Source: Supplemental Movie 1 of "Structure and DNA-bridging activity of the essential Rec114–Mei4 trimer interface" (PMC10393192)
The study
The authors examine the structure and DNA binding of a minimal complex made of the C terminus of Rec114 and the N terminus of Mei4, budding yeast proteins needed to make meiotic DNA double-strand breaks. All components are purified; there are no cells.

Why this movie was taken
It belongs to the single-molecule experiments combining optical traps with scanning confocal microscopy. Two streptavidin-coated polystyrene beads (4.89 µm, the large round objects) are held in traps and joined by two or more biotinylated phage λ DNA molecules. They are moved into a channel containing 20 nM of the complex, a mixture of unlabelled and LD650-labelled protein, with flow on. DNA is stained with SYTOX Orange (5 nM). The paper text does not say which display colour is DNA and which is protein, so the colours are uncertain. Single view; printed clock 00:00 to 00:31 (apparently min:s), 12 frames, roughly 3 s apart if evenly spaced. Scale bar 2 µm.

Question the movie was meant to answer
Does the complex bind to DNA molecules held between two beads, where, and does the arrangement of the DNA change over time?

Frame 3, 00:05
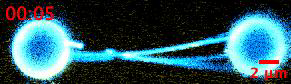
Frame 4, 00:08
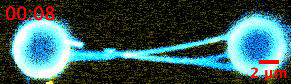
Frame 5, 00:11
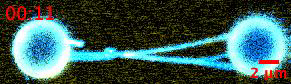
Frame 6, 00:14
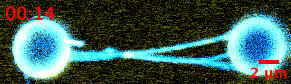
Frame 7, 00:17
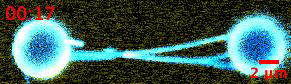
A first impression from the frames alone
Protein loads on one side of the crossing, although DNAs also run together on the other side. Seen: from 00:05 the strongest second signal sits at the junction and just beyond it. The shared stretch toward the first bead, which contains several DNAs, gains little at first, rises slowly from about 00:14 and stays a broad band. If parallel DNA alone were enough, both sides should load and narrow alike. Inference: the complex may need duplexes held steadily within its reach, as at a converging fork or wrap, or the first-bead stretch may lie at different depths and only overlap in projection. This qualifies a simple 'prefers side-by-side DNA' reading.

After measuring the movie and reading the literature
Protein coats one side of a DNA crossing
In one filmed bundle of DNAs, a yeast meiotic protein quickly coated the crossing and the strands on its far side but was slow on the near side, and how close the strands look in the image does not explain why.

The test that would have settled the cause came out against my first reading. I had supposed that DNAs on the slow side were simply too far apart. Bin by bin along this tether, visible spacing does not predict early protein gain (rho 0.20, p 0.52, 13 non-independent bins).

What is seen is narrower. The Rec114-Mei4 DNA-binding core bridges duplexes. In Movie S1, one tether, protein appears by 00:05 at the crossing and on the arms toward the far bead. The stretch by the first bead gains little at first and catches up partly later. Because bright DNA is drawn white, the merge exaggerates the junction from the start. Even so, red rises there while blue falls, and the colour decomposition gives gains of about 70, 48 and 5 units at junction, near arms and first-bead stretch by 00:08. The paper's separate protein channel, Fig 5B, agrees in both panels that show tracks, and Fig S12B argues against dye crosstalk. By the end, summed red gains on the first-bead stretch overlap those on the arms, so the difference is chiefly one of timing.

The first-bead stretch is two lines about half a micrometre apart, a spacing the same fit does not report on an isolated arm. But the junction lines began equally far apart, the arms farther, and both loaded fast; a narrow waist beside the crossing loaded least. Apparent closeness is therefore not the determinant here. The likeliest account, at even odds, is contact below optical resolution: each far arm may already be a tight bundle. DNA number per line, depth, tension and twist were not measured, and the movie cannot supply them. If all far-side DNAs continue to the first bead, one near-side line must hold several, which counts against this account.

Repeats are thin. Movie S2 has one crossing with uneven arms, confounded by dangling DNA, and its single bottom DNA stays bare. Fig S11A has one crossing that loads one arm before the other. Movie S3 concerns protein loss; S4 and S5 cannot test it.

The paper states the general rule: aligned DNA is coated, single DNA is not, and 21 of 23 crossing trials start at or near the crossing. That count concerns where loading starts, not one-sidedness. Cohesin bridging was also concluded to need proximity. The paper displays the slow stretch without discussing it in the passages read. What remains is one tether in which projected parallelism fails to predict loading: a fair reason for z-stacks and a spacing-controlled four-bead test, not a new result.

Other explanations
1) In-plane spacing of the two near-side lines alone: lines are real, but spacing fails to predict loading. 0.12.
2) Near-side DNAs overlap in projection but differ in depth: would explain the unloaded narrow waist; no z-stack. 0.13.
3) More DNAs on the far side, e.g. a far-bead loop hooked at the crossing, so the two sides are not the same molecules: waist green sum 1662 against 2360 at the junction and 2280 near side fits, but clipping and width confound it. 0.12.
4) Geometry, tension, twist or flow favouring one side beyond contact: no force or angle data. 0.08.
5) Saturation artefact as the whole effect: red rises while blue falls, and Fig 5B's separate channel shows it. 0.03. About 0.02 left for others.

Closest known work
Nearest: PMC10393192, source, opened in passages and figures: same data; gives the alignment rule and displays this asymmetry without comment. Left as new: only the remark that projected parallelism and spacing in this one tether do not predict early loading. PMC9882322, preprint, passages opened: same statements. PMC6881171, cohesin, passages opened: bridge formation concluded to require physical proximity of dsDNA; same principle, different protein, no progressive coating in the passages read. PMC13168374, ComEA, abstract only: bridging oligomers condense DNA; no crossing asymmetry in the abstract.

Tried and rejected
Rejected on re-check: my first claim that a half-micrometre spacing explains slow loading, and the derived 'upper limit on closable spacing', since far-side arms 0.77-0.86 um apart load. Saturation as whole cause rejected. Valley/peak ratio was uninformative. First S3 measurement used wrong rows, redone. Earlier summed-RGB spacing ignored clipping; the green-only clipped fit agrees early but is weak late. Multi-trap literature searches gave few relevant hits, so absence is weak evidence.

